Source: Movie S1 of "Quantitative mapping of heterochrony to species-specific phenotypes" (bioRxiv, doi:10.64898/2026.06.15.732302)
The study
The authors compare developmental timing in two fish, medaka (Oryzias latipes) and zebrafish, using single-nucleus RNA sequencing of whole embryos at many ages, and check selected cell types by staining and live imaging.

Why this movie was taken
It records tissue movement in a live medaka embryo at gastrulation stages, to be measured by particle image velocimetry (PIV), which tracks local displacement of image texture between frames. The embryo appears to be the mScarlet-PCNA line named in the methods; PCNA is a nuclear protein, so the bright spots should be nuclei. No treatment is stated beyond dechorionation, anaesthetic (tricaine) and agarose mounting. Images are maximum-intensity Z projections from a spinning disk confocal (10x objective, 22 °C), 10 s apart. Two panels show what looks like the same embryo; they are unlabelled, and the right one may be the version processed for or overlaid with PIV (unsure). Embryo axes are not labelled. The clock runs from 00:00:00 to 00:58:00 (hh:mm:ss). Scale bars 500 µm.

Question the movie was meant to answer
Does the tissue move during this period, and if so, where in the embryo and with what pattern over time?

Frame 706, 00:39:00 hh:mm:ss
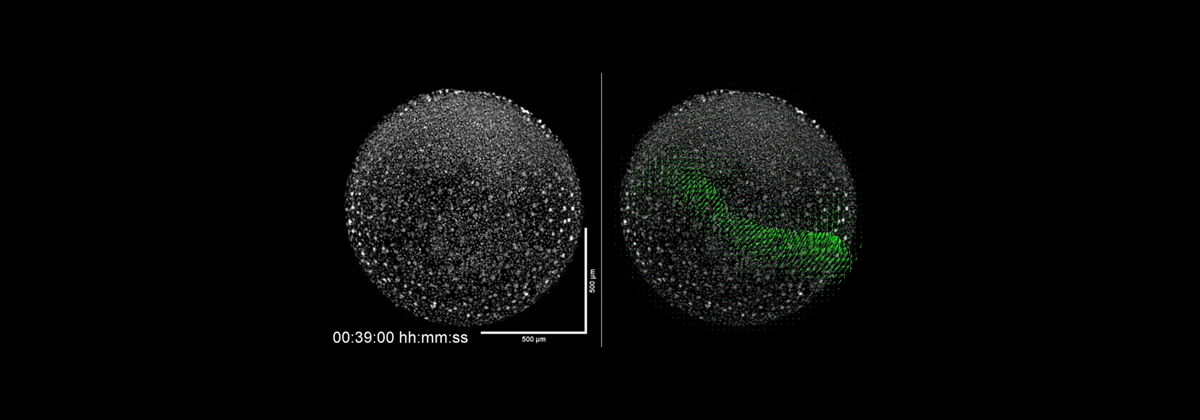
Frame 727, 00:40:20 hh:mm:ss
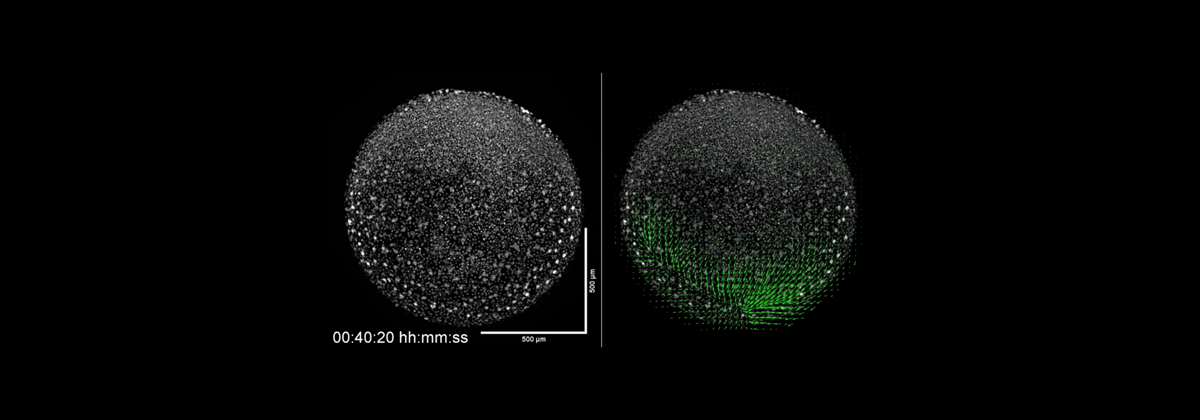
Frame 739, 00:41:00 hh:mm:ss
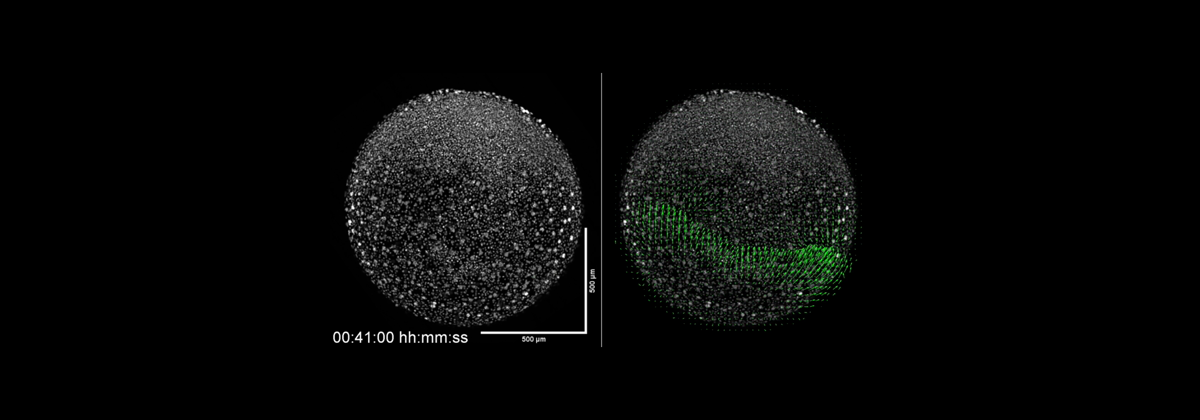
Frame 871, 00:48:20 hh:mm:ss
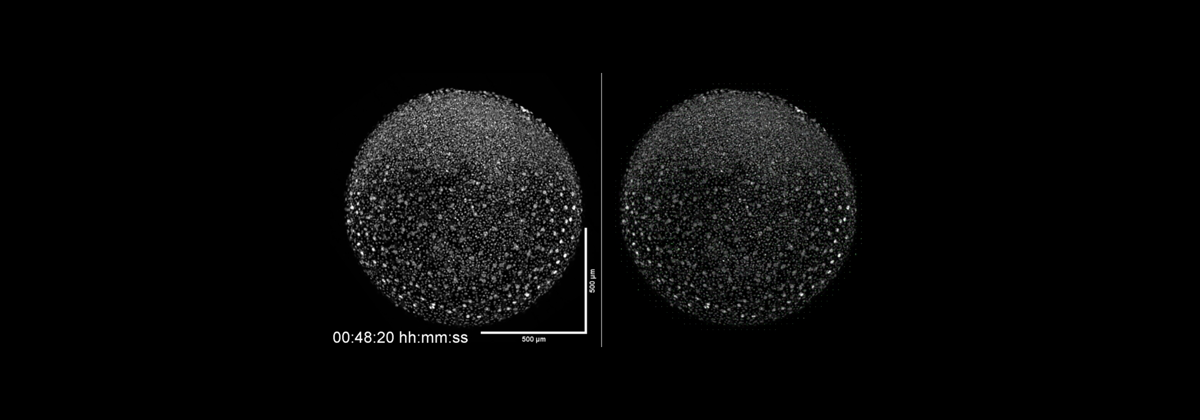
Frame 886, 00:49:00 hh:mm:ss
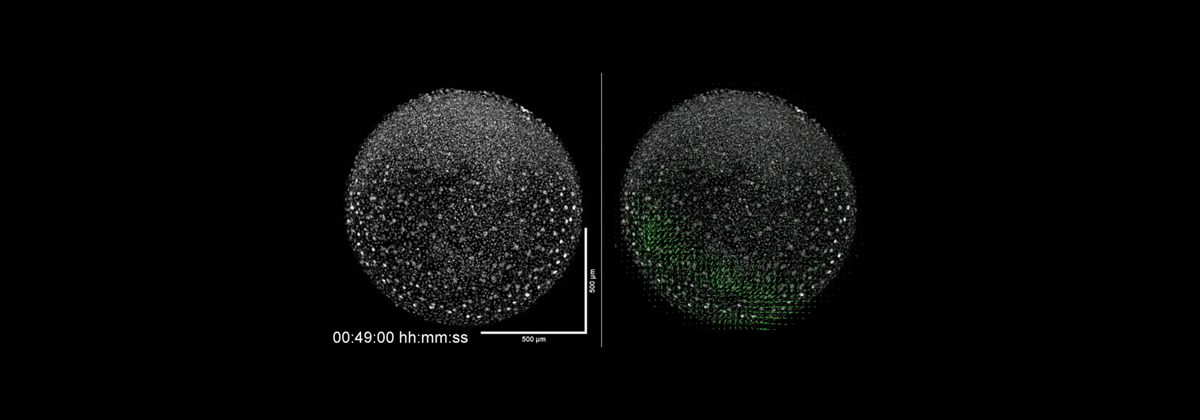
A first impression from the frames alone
A contraction focus starts inside the sheet ahead of an oncoming front and opens into a ring. As recorded in Note 16, a separate focus appears at about 43:20 well ahead of the eighth front. It becomes a ring by 43:40, and the two fronts meet near 44:00 without crossing. Fronts that cancel on meeting are the signature of an excitable medium with a refractory phase. The focus is too far ahead to have been reached by a 5-8 um/s relay, but it lies within tissue already being stretched by the front. Inference: stretch may trigger contraction at a distance, which would let mechanical coupling seed new waves. A spontaneously firing cell is the main alternative.

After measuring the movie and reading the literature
Second contraction centre fires ahead of a wave
In one of twelve contraction waves in a single gastrulating medaka embryo, a second contraction started inside the sheet about 450 µm ahead of the main wave and spread as a ring to meet it; it began before the tissue there was measurably stretched, so stretch is an unlikely starter, but the real trigger is untested.

Early medaka embryos have a thin layer of stellate cells whose contractions sweep the ventral two thirds of the embryo. The source paper says the waves emanate ventrally and counts twelve in this recording. In one of the twelve, the eighth, a second contraction centre appears well inside the sheet. The trigger cannot be tested here: there is no calcium signal, no perturbation and only one event in one embryo.

The observation holds. I recomputed motion from the unprocessed panel and mapped local shrinkage. A compact patch near the border with the densely packed dorsal cells contracts at 7 noise SD by 43:10 and 33 SD by 43:30, then opens into a ring moving at about 6 µm/s while its centre re-expands. The authors' own arrows converge there. Ring and front fuse near 44:00, and no tissue just below the focus contracts again. That fits a refractory, excitable sheet, but most waves show no repeat contraction and several fade near this latitude, so it is not proof of annihilation.

The proposed cause is not supported as a starter. Contraction at the focus is probable at 43:00 and certain at 43:10, when the nearest front-level contraction was 447 and 365 µm away. Before that the focus shows no expansion above noise, and its surroundings ranked only 59th-71st percentile for stretch among upper sites at 43:00-43:10. In the other eleven waves the same site was stretched more than at that onset and no early focus fired. Two results cut the other way: by 43:20, as the focus strengthened, its surroundings were clearly stretched, so stretch might amplify a start; and a small inward drift before wave 10 led to nothing, so the 43:00 onset is less firm than 43:10.

The simplest reading, which I put at about 65%, is an extra site of spontaneous firing. Waves in this embryo often start in separate ventral and lateral patches that change from wave to wave; here one lay unusually far dorsal. A search of all twelve waves found no other growing interior focus. A weak spot 82 µm away in wave 4 did not grow. A skipped wave beforehand is not enough, because waves 10 and 12 followed similar fading without a focus.

The left flank began 10-30 s earlier, so a fast hidden signal stays possible; calcium imaging of more embryos would decide. The other movie shows notochord. Fig. 2B pools all waves and hides the event. The nearest paper I opened describes shifting wave origins and refractoriness in fly discs. The 1995 calcium study of this very layer could not be opened, so earlier description is quite possible. This is a real but modest single case of a known kind of behaviour.

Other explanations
1. Stretch at a distance starts the focus (first reader's inference), about 15%. For: surround is stretched by 43:10-43:20 and growth is steepest then. Against: onset precedes measurable stretch, stretch rank only 59-76%, and larger stretch in other waves gave no focus. Tension without measurable strain, or stretch amplifying a start, is not excluded.
2. Fast hidden signal (calcium or electrical) from the left-flank start, about 12%. For: the left patch leads by 10-30 s. Against: about 525 µm in that time needs roughly 17-50 µm/s against the ~6 µm/s ring, with no contraction between.
3. PIV, drift or focus artefact, about 2%. Two algorithms on raw pixels and the authors' overlay agree; sharpness is flat and intensity rises only on compaction.
4. Motion in a deeper layer or out of view, about 3%; the projection hides depth.
5. Tissue left rested because wave 7 faded before it (-0.010) becomes prone to fire. Against: waves 9 and 11 also faded there and waves 10 and 12 had no focus. At most permissive; compatible with the best reading.

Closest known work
Nearest paper opened: PMC5317010, Drosophila wing discs. Same: rhythmic waves in an epithelium, origins that vary in place, a proposed refractory phase. Differs: calcium in fly tissue, no contraction mapping. Left as new: one ring-forming contraction focus ahead of, and meeting, a front in the medaka stellate layer.
- PMC10844222 (opened): several local pacemakers launch calcium waves in anal sphincter muscle; fixed sites, different tissue.
- PMC11458798 (opened): embryonic gut calcium waves; cites mechanosensitive waves and colliding contractile waves in intestine.
- Simon & Cooper 1995 (source ref 41; no PMC id found, NOT opened, title only): calcium oscillations and waves in this very layer. It may already describe several origins or collisions. Cope et al. 1990 and Webb et al. 2011 also not opened. This is the main gap in the novelty check.

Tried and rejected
- Stretch as starter: measured at the focus, in a surround ring, against other sites and against the other 11 waves; not supported as starter, not excluded as amplifier.
- More foci: growing isolated patches searched in all 12 waves; only this interior one. Isolated patches late in waves 1-5, 8 and 11 all shrink and are dying remnants of fronts.
- Wave-4 spot: significant but does not grow.
- Onset at 42:50: rejected, any-site P 0.80.
- Rest after a skipped wave as sufficient cause: rejected by waves 10 and 12.
- "No pixel contracts twice" as special evidence of collision: downgraded, since most waves show the same.
- Ten literature searches found no open paper on medaka stellate-layer waves.

